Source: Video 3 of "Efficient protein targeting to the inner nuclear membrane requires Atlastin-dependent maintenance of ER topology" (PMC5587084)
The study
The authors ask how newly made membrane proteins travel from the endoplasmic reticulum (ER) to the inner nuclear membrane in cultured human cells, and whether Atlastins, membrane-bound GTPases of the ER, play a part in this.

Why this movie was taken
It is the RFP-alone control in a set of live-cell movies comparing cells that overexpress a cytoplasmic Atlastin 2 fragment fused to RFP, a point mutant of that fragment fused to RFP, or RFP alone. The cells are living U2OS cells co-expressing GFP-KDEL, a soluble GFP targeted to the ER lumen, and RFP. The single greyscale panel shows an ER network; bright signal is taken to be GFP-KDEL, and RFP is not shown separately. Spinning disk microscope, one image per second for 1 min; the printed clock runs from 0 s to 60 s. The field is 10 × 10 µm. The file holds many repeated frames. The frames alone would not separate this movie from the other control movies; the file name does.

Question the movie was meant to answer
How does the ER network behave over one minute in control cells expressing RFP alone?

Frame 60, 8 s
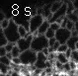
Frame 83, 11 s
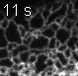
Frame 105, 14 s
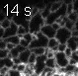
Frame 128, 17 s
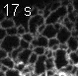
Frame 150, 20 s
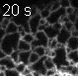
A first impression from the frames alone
One elongated mesh keeps its place, shape and tilt for about 36 s while its neighbours turn over in seconds. Seen: from about 8 s to 44 s an oblique mesh roughly 2–2.5 µm long and 1 µm wide can be recognised in almost the same place and orientation. Small meshes around it appear, merge and close. By 46 s it is no longer recognisable. The notes do not follow it, and the summary stresses that the pattern is replaced by 60 s. Inference: the space may be held open by something the lumen marker cannot show. A mitochondrion would fit the size and elongated shape, and its departure could explain the sudden loss. Alternatives are walls pinned along microtubules or a chance survivor among many meshes.

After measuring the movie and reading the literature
Larger holes in the ER net last longer
One slanted opening in the ER network really did stay put for about half a minute, but several other large openings in the same movie lasted about as long or longer, so it looks like ordinary slow turnover of big openings, although what lies inside it was never imaged.

What cannot be settled comes first. Only the ER lumen is shown, so whether an organelle or microtubules hold this opening cannot be tested. The cause below is inferred.

The peripheral ER is a net of tubules that is constantly remade: new tubules split openings and small openings close. The first reader saw one slanted opening that seemed to resist this for 36 s and suggested a hidden mitochondrion.

The opening is real. A line fixed along its middle is uncrossed from 8 to 45 s (about 10-11 to 44 s by a second profile), and at 20-43 s its tilt varies by 2.6 degrees. The near-duplicate image found in all five movies was removed, and there is no splice at 46 s.

Its history is less special than described. A smaller slanted opening is there from 0 s and lengthens at 7-10 s. It widens from about 1.2 to 1.7 um. At 44-46 s it is cut back and turned, but 2-3 um2 of it remains at the same centre to 60 s.

The contrast with neighbours is largely one of size. With the stricter tracking, 3/9, 4/9 and 5/8 openings of 2-6 um2 seen at 8, 14 and 20 s survive to 44 s, against 1/15, 0/19 and 1/13 below 1 um2; with frames shuffled, 0-1 of 8-9 large ones do. At least four others keep their place for about 38-61 s. Video 5 agrees (5/7, 5/9, 3/6 against 1/15, 0/8, 0/14); in video 1 openings of 1-2 um2 do nearly as well as larger ones.

Several measurements cut the other way. Only 41 of 445 other large templates stay uncrossed as long, so this opening is in the upper tenth. The measures themselves favour large openings. Crossing rates disagree: the paper's counts, read by eye, predict about 80% survival over 36 s, a COS-7 rate only 6-25%.

I still consider ordinary turnover best supported, at about 75%. Pinning is possible (15%) and can act with it, but the walls move as much as those of peers. An organelle is less likely (7%): the opening changes shape and outlives its supposed occupant. Its dark interior is confounded by the thin cell edge.

The nearest paper I opened, PMC11494354, already gives area-dependent growth, splitting and survival of ER polygons, by theory, simulation and COS-7 data. PMC8355327 infers organelle and microtubule contacts from tubule behaviour. What is left is one example in U2OS. In the source paper I opened Figs 3, 5, Fig 5-supplement 1 and the reporting form; they count polygons and attachments, and the parts read give no lifetimes.

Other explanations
(a) Organelle holding the mesh open: about 7%, untested. For: size permits it; uncrossed for 38 s; darkest interior of the 16 long tracks (median 15.4, wall ratio 0.23), though it lies near the thin dim edge and two large peers have ratio 0.25. Against: short axis grows from about 1.2 to 1.7 um and strip becomes oval; the space shrinks and turns but stays open after 46 s; peers behave alike.
(b) Walls or corners pinned to microtubules or contact sites: about 15%, untested, can act together with the main explanation. For: steady tilt. Against: 45% of its outline is within 0.19 um after 20 s, peers 16-66%, so its walls are not unusually fixed.
(c) Artefact: <1%. One near-duplicate image at file frame 251 occurs in 5 of 5 movies and was removed; no splice at 45-46 s (frame correlation 0.82-0.85).
The remainder, about 2%, is unknown.

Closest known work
PMC11494354 (opened, passages): ER as an active liquid network. Large polygons grow, small ones shrink, splitting scales with perimeter, survival depends on area and is longest at intermediate areas (survival from simulation and theory; growth law compared with COS-7). Same: size-dependent survival. Differs: not U2OS, no single mesh followed; it also models pinning and cites minute-scale persistent points in plants. Left as new: only one more example in U2OS cells.
PMC8355327 (opened, passages): tubule dynamics in Vero and MRC5; infers contacts with organelles and microtubules, including mitochondria, from tubule shape and fluctuation. Bears on rivals (a) and (b); no mesh lifetimes in the passages returned.
PMC4033215 (abstract only): persistent tubules and cisternae in plant ER. PMC4585081 (abstract only): plant mitochondria and ER dynamics. Neither opened.

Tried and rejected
Overlap 0.4 tracking: permissive (full shuffle still gives 1-5 tracks >=20 s and 61 s maxima); kept only beside the 0.5 counts with a partial shuffle (0-1 of 8-9 large survive). Fixed-template runs stay long in shuffled order for big meshes (p90 29-41 s): they measure place occupancy, not identity. Fixed medial line: less dependent on segmentation after the template is set, but still favours large meshes; medians 3, 6 and 17 s for 0.3-1, 1-2 and 2-6 um2, 4, 5 and 19 s-type gradients also in other movies only in part comparable. Templates are repeated looks, not independent meshes, so no p value is given. Organelle from interior darkness: confounded by position. Splice at 46 s: none.

